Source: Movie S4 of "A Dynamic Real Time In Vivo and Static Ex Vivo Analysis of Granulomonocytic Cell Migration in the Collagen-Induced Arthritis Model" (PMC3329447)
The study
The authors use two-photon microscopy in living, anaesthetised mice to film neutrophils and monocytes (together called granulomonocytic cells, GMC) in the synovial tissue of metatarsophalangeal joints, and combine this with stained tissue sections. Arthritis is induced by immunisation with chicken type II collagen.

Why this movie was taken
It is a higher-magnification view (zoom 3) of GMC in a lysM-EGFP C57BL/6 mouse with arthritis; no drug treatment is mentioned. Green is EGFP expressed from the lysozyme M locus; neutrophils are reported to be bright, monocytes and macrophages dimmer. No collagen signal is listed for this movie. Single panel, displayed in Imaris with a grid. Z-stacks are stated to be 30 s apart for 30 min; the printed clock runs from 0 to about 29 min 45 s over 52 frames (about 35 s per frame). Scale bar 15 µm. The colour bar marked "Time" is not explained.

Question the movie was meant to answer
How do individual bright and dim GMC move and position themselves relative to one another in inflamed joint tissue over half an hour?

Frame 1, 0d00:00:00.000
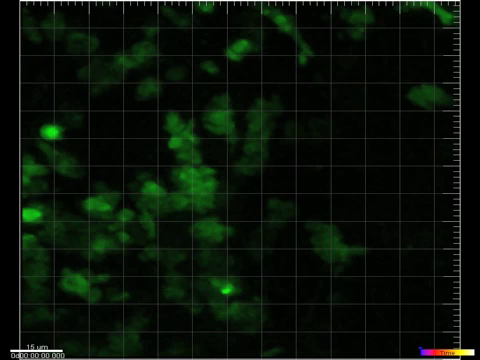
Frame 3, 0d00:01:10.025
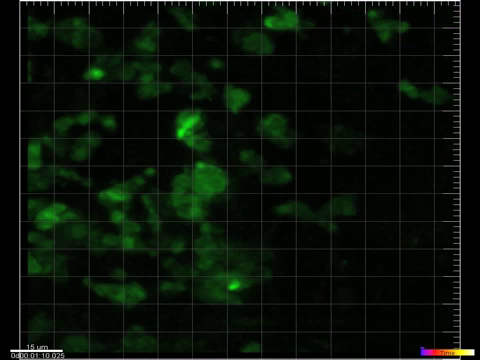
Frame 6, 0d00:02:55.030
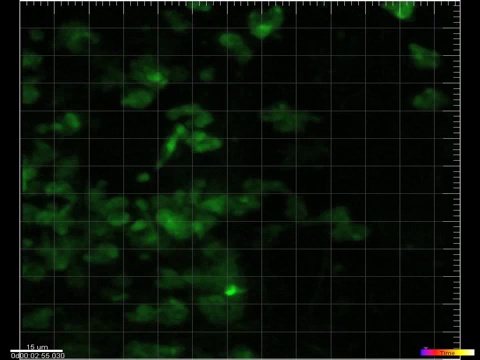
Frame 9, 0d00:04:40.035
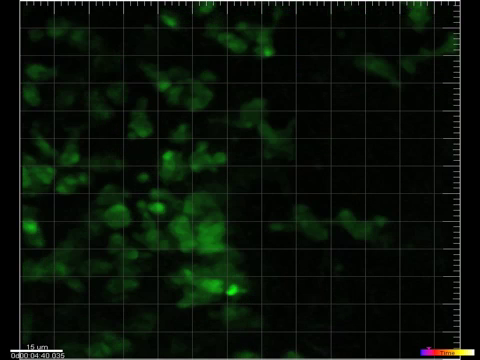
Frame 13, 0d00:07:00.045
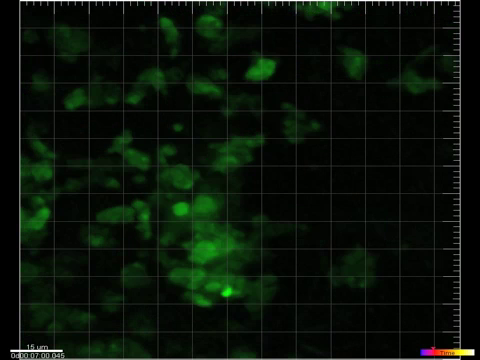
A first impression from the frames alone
Cluster grows while nearby tissue, mainly left and lower left, becomes emptier, suggesting a swarm fed by local redistribution. Seen: at the start, GMC are scattered through the left third of the tissue and the aggregate is small. From about frame 25 the aggregate is a broad continuous mass, and by frames 46-50 the tissue to its left is visibly sparser. Earlier measurements found higher labelled cover near the centre and no rise beyond 45 µm. Known: neutrophil swarms grow by attracting cells from surrounding tissue. Inference: chronic arthritic synovium, with no laser wound or visible trigger, may start swarm-like clusters that collect local cells rather than new arrivals from blood. Members leave as well as join, so this would be a weakly retaining swarm.

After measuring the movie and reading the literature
Growing joint cell cluster; only left side empties
In one film of an arthritic mouse joint, a cluster of white blood cells grows while the tissue on its left empties, but none of the 29 cell paths that could be followed from that left strip reached the cluster, so where its cells came from is untested.

The decisive tests of where this cluster's cells came from (full-depth counts, marking neighbours, blocking attractants) cannot be made from this movie. The one path test that could be run did not support the first reader: none of 29 tracks starting in the left strip reached the cluster core. While the strip emptied, 11 of 20 ended closer to the cluster, with no net approach.

What is seen is simpler. In one cluster, in one mouse, labelled cover of the core doubles from 0.34 to 0.71. Tissue immediately to the left empties from 0.44 to 0.09, and detected blobs there fall from about nine to about three. Most of this precedes frame 20, when a bright landmark has hardly moved, and the whole view brightens, so neither lateral drift nor bleaching explains it.

The claim needs trimming. The lower left dips and recovers to 0.20. Right and lower right fill up, and no depleted ring surrounds the cluster.

The signal budget is mixed. Up to frame 26, signal lost on the left (70k units) nearly equals that gained in the core (79k), as local redistribution would predict. Afterwards the core gains 143k, the left loses 17k and the view gains 165k, so later growth needs cells or signal from beyond the view or depth.

Some movement evidence favours local supply. After frame 26, 8 of 9 left-strip tracks ended closer to the cluster, and texture flow at left points weakly toward it, though synthetic zero-flow films give readings as large. Overall inward speed is 0.15±0.12 µm/min, no more than around several arbitrary centres. My tracker also missed much of the inward motion built into synthetic films and loses fast cells, so its negative results are weak. About 20 µm of residual tissue movement and rising haze leave a depth shift possible.

Movie S3 also forms a cluster while surrounding cells vanish, but its collagen signal falls 60%, so it is no clean replicate. Healthy S1 has too few cells to test.

The authors took this movie to show cluster formation. Figure 3B prints its stills; the text says both cell types are attracted to clusters, cites similar clusters elsewhere and proposes C5a as a focus. Figure 2E shows rising immigration; possible minor surgical or laser damage is acknowledged. Swarms growing by directed migration are established elsewhere. Only the one-sided emptying is unreported. It is real in this film; its cause, and any link to cluster growth, is untested.

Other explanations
1. Swarm fed mainly by local cells (first reader), about 17%.
For: left loss about equals core gain up to frame 26. In frames 27-52, 8 of 9 left-strip tracks and 8 of 8 left-sector tracks ended closer (sector mean 4.9±1.2 µm). Texture flow at left is rightward, 0.56±0.22 then 0.63±0.24 µm/min.
Against: 0 of 29 left-strip tracks reached the core, and there was no net approach while the strip emptied; late approach comes when few cells are left. Left-sector early mean 0.6±1.1 µm (12 of 22 closer). Overall inward speed 0.15±0.12 µm/min, no larger than around several arbitrary centres. Synthetic zero-flow texture readings reach ±0.9 µm/min, and the upper-right region moves +0.76±0.39, away from the cluster.
Limit: the tracker loses fast cells and recovered little imposed inward flow at 7 µm/min random speed, so failing to see arrivals is weak evidence. Above-sector late retreat (-2.1±0.9) and below-sector approach (+3.0±2.1) are in the direction upward tissue drift would give.

2. Shift of imaged depth or tissue drift, about 18%. For: about 20 µm upward landmark movement; a ring-shaped static cell enters at the lower edge around frame 28; haze rises. S3 loses 60% of its collagen area while cells vanish. Against: most left loss precedes the lateral drift; individual cells visibly rearrange. Depth cannot be tested from this projection.

3. Bleaching or display scaling, under 5%. Against: whole-view signal rises and loss is regional.

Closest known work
PMC3329447 (source, opened) is nearest: same cluster, same movie, same attraction claim. Left as new: only the one-sided emptying and its measured timing.

PMC9038224 (opened, passages): swarming review; neutrophils switch from random to directed movement to form clusters under many inflammatory conditions, and members can leave and re-route. Same idea as the first reader's; differs in relying on injury or infection rather than arthritic synovium.

PMC8298094 (opened, passages): zebrafish swarms growing by coordinated migration toward a pioneer cell after a wound; some clusters transient. Differs in organism and trigger.

PMC7066238 (opened; no match for swarm, cluster or aggregate): autoantibody skin disease.

PMC7417741 and PMC10148166: search openings only. Chtanova 2008 and the source's lung and skin comparison papers (refs 14, 27) were not read.

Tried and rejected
Fate of left-strip tracks: 0 of 29 reached the core; in the wider left area (x < 38 µm at start) 3 of 43 ended beyond x = 38 µm, though starts near that line need little movement.
Blob tracking: 176 tracks of 5 or more frames; median frame-to-frame speed 3.4 µm/min against the paper's 7.7 in cluster regions, so biased to slow cells; failed to recover modest synthetic inward flow.
Texture cross-correlation flow: scatter too large on synthetic zero-flow data.
Concentric shells: hide the one-sidedness.
Movie S3 as depletion replicate: largest green object 99 to 500 px (frames 1-17) while the rest falls 2050 to 528 px, but collagen area falls 51.7k to 38.1k by then and 20.5k at the end, and the cluster itself fades to 135 px.
Bleaching and repeated frames: not supported.

